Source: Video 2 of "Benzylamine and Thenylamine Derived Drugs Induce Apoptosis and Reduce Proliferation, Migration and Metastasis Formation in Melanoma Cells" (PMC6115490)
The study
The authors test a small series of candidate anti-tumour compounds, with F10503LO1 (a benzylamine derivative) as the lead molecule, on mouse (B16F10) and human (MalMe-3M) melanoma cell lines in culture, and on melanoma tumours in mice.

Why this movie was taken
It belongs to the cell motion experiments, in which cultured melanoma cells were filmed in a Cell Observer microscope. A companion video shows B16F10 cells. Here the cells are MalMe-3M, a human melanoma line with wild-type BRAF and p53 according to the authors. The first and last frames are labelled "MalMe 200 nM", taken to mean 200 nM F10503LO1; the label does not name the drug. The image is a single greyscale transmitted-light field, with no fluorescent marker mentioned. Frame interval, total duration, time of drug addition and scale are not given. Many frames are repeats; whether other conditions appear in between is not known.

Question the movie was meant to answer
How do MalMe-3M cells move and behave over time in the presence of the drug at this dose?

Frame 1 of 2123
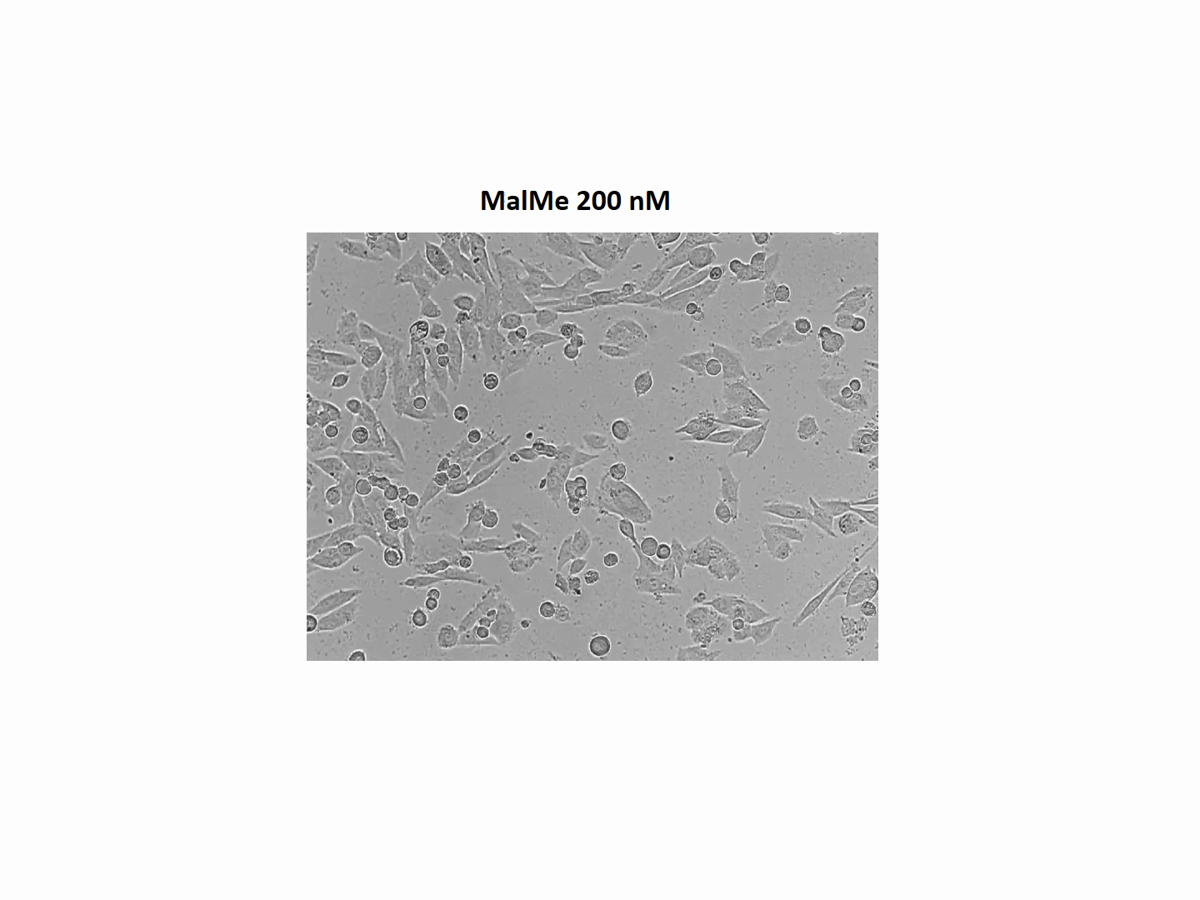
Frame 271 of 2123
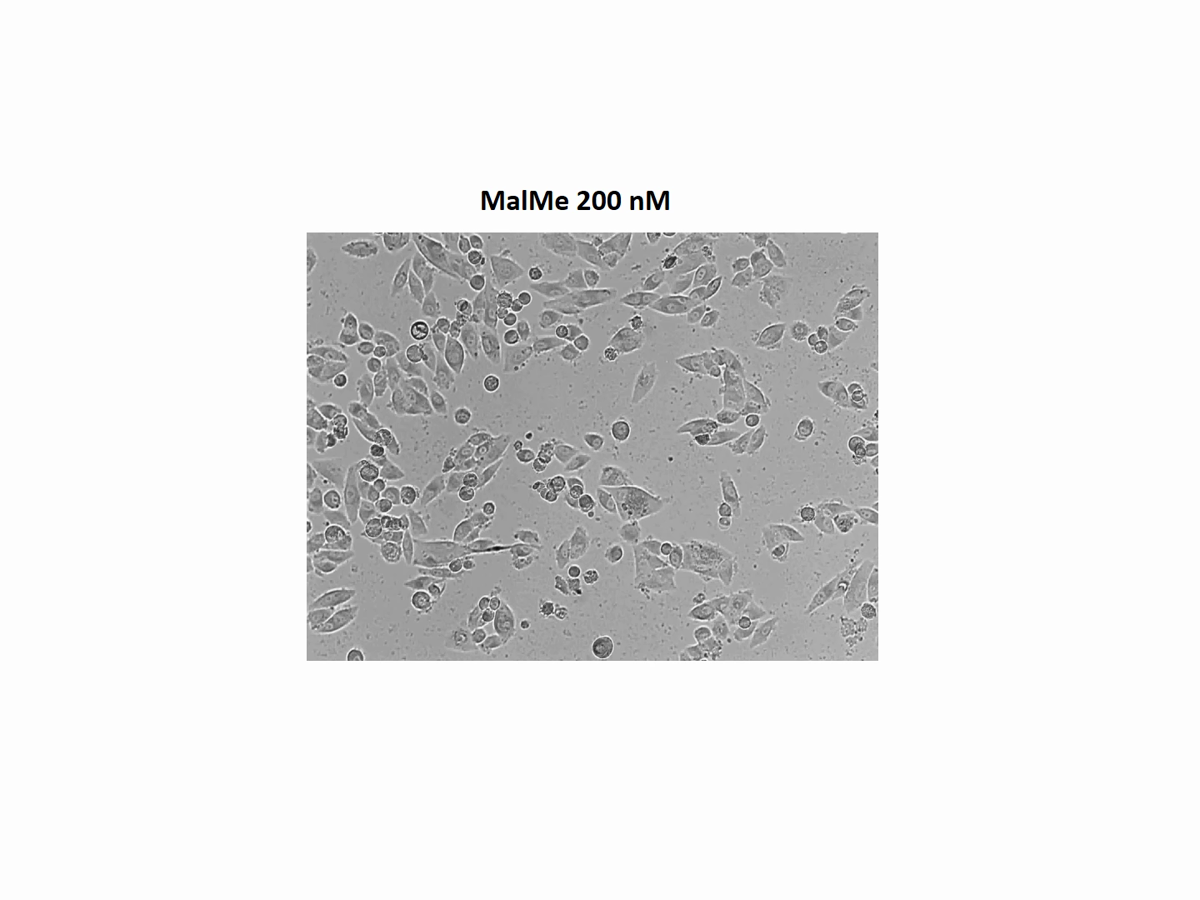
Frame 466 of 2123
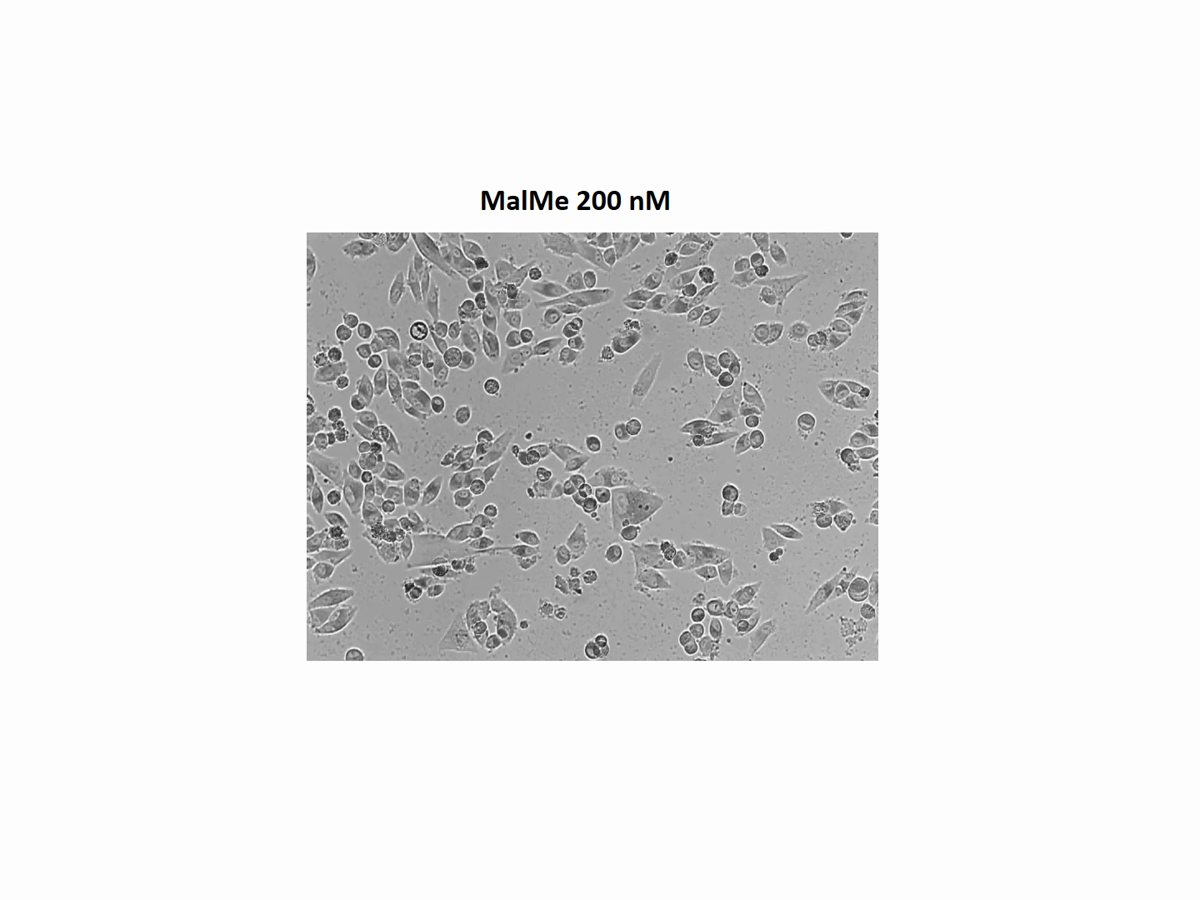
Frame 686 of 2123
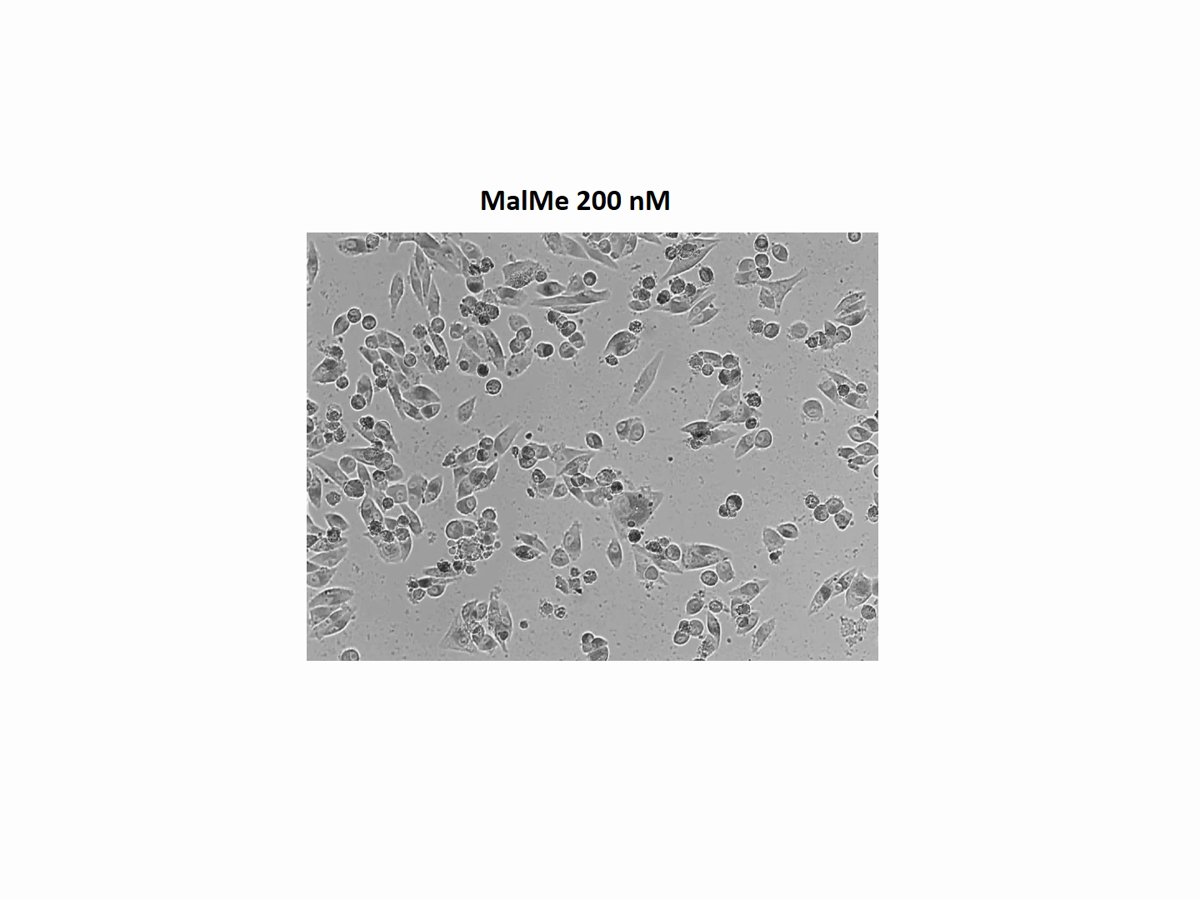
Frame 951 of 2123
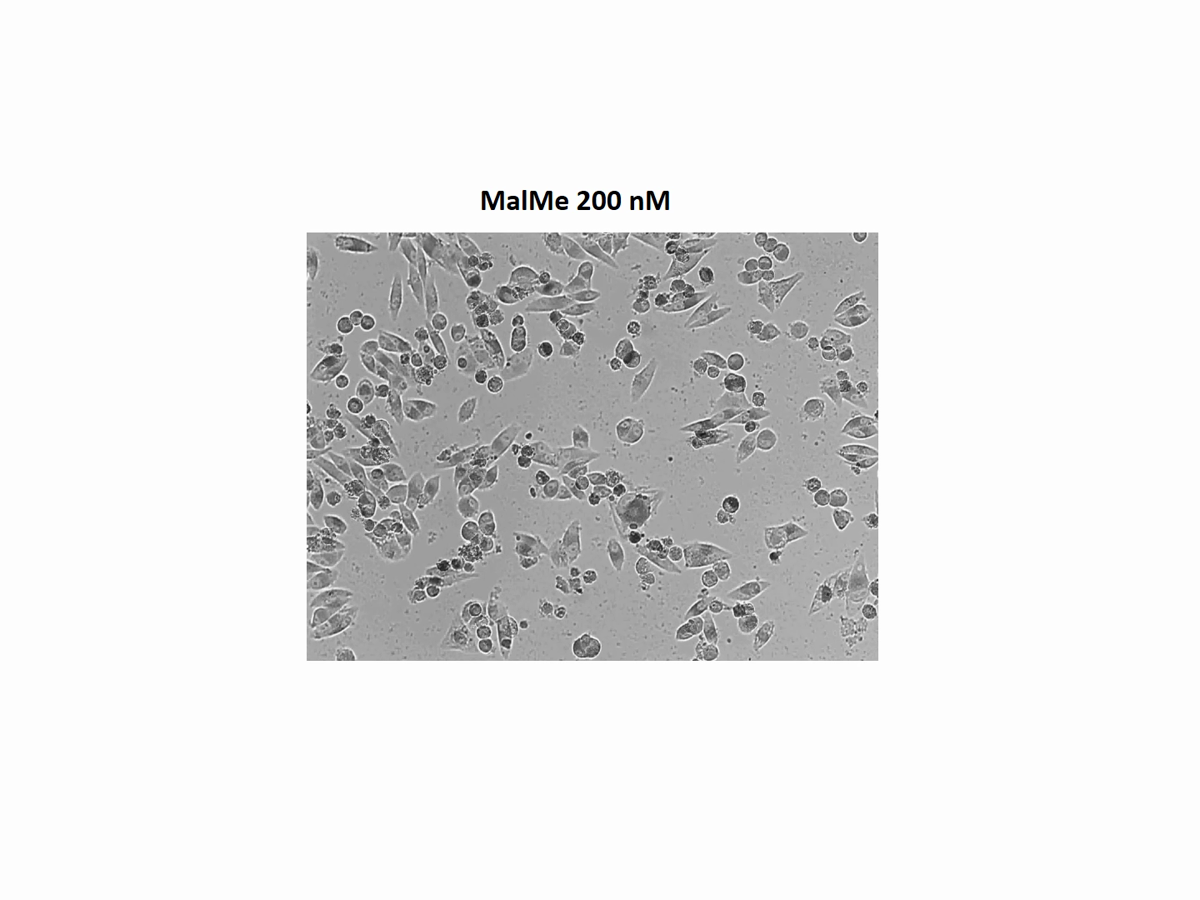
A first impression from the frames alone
Cells round from the first frame divide only after a very long round phase, and at nearly the same time. Both cells are already smooth balls at frame 1. They stay single through frame 271 and show two or more bodies at frame 303 (bottom edge) and frame 363 (below the gap); the notes put cleavage near frames 300 and 340. If they were mitotic throughout, mitosis lasted at least 300 frames and then finished, which suggests a delay rather than a terminal arrest. Near-coincident cleavage of distant cells could reflect a culture-wide release, such as recovery from handling or partial drug adaptation, or be chance in two cells. Without a frame interval or DNA marker, a loosely attached interphase cell that entered mitosis late is equally possible.

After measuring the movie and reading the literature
Long-round melanoma cell divides; mitotic delay unproven
Two melanoma cells that are already round when the film begins come apart about 300 film frames (38 real images) later; one looks like a true and possibly very slow division, the other does not, and their similar timing is ordinary because many cells in the field split in the same period.

What is missing comes first: no DNA marker, no frame interval and no untreated MalMe-3M film, so neither cell-cycle stage nor drug effect can be proved.

Two balls present at frame 1 do come apart (2 of 2). After removing repeated frames, the 300 frames are about 38 real images. The cell below the gap stays one ball for 43 images, blebs, elongates and gives two near-equal bodies at frame 345, as in division. The cell at the bottom edge shows concentric rings, shrinks, and throws out unequal bodies with a pale blister; the pieces later merge and part again. That is not clear cleavage.

The field has its own clock. In four of five cells with both ends seen, rounding to splitting takes 9-13 images; in the fifth, about 22 images pass from loss of the nucleus to the split. The gap cell exceeds all five. Was it mitotic throughout? Cells about to divide have a smooth interior. Across eight such cells and seven round non-mitotic-looking traces, interior texture separates single images well (AUC 0.989). By that test the gap cell matches mitotic cells in 31 of 31 early images, and its later rise is also seen in two cells that plainly divide. This went against my first reading. On the other side, it shows a ring with a dark dot like a nucleus; the ring score is high but a poor separator (AUC 0.66). I put prolonged mitosis at about one half and late entry of a rounded interphase cell at about 40%. One neighbour, 417, shows late entry directly, rounding with its nucleus still visible. The bottom cell mostly matches the non-mitotic class.

The coincidence is ordinary: ten splits in hand-picked cells fall between images 3 and 46, and 11 of 45 pairs lie within six images. Twelve other balls at frame 1 had mixed fates: four re-spread, three split, one became debris, two stayed round, two were lost to view.

The paper uses the film for motility only. Figures 1-3 and the supplement hold no division timing, and Video_1 is another cell line. The nearest opened paper finds mitosis short and constant (PMC5077699).

Seen: two splits, one division-like, after a long round phase. Inferred: stage. Untested: cause. A DNA marker and a vehicle film would decide it.

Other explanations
Gap ball = two stacked cells sliding apart (~10%). For: ring-like contents. Against: one smooth outline for 43 images, abrupt blebbing and elongation.
Bottom ball = cell-in-cell, a compound body, or a blistering dying cell (~80% together). For: concentric rings, unequal parts, pieces that merge near u128 and part again. Against: no membrane marker; a multipolar or failed division of a large cell could look alike (~20%).
Culture-wide release (<5%). Against: ten splits spread over u3-u46.
Loose attachment in general. For: of the 12 other balls at frame 1 that I followed, 4 re-spread (462, 610, 805, 477), 3 split, 1 became debris, 2 stayed round, 2 could not be followed. Against as a full account: 3 of these 12 do split, all by u7.
Frame repeats make 38 images look like 300 frames, but do not create the events.

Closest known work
PMC5077699 (opened in excerpts), nearest: mitosis is short and nearly constant, about 45 min across seven lines. Same: supports a within-field clock. Differs: not melanoma, no such drug. 
PMC10165398 (opened in excerpts): interphase cells round on partial loss of adhesion, resembling mitotic rounding. Same: round need not mean mitotic. Differs: HeLa, Accutase, later division not followed.
PMC4868679 (opened in excerpts): taxol-held mitosis ends in death or slippage. Same: prolonged mitosis under a drug. Differs: known antimitotic; here a long-round cell divides.
PMC5505699 (opened in excerpts): mitotic entosis; a lead for the bottom cell only.
PMC9520339 (not opened; search result): fates after mitotic arrest.
Left as new: at most one possible slow mitosis under this compound, cause unknown.

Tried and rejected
My first reading, that both balls were mostly non-mitotic, is withdrawn for the gap cell: a retest with tracked centres put it with the mitotic cells in 31 of 31 early images, and its late rise in texture, which I had called the reverse of mitosis, also occurs in 490 and 417. The 490 value in a check (15.2, maximum 50) had a centring error; retracked it is 16.1. The ring-dot score was run twice: correlation is weak (AUC 0.66); contrast is better (0.926) but leaves the gap cell between classes. Foreground coverage jumps with mask merging and was not used. Area includes the halo and cannot separate division from stacking. Reference classes were chosen by eye and unblinded.

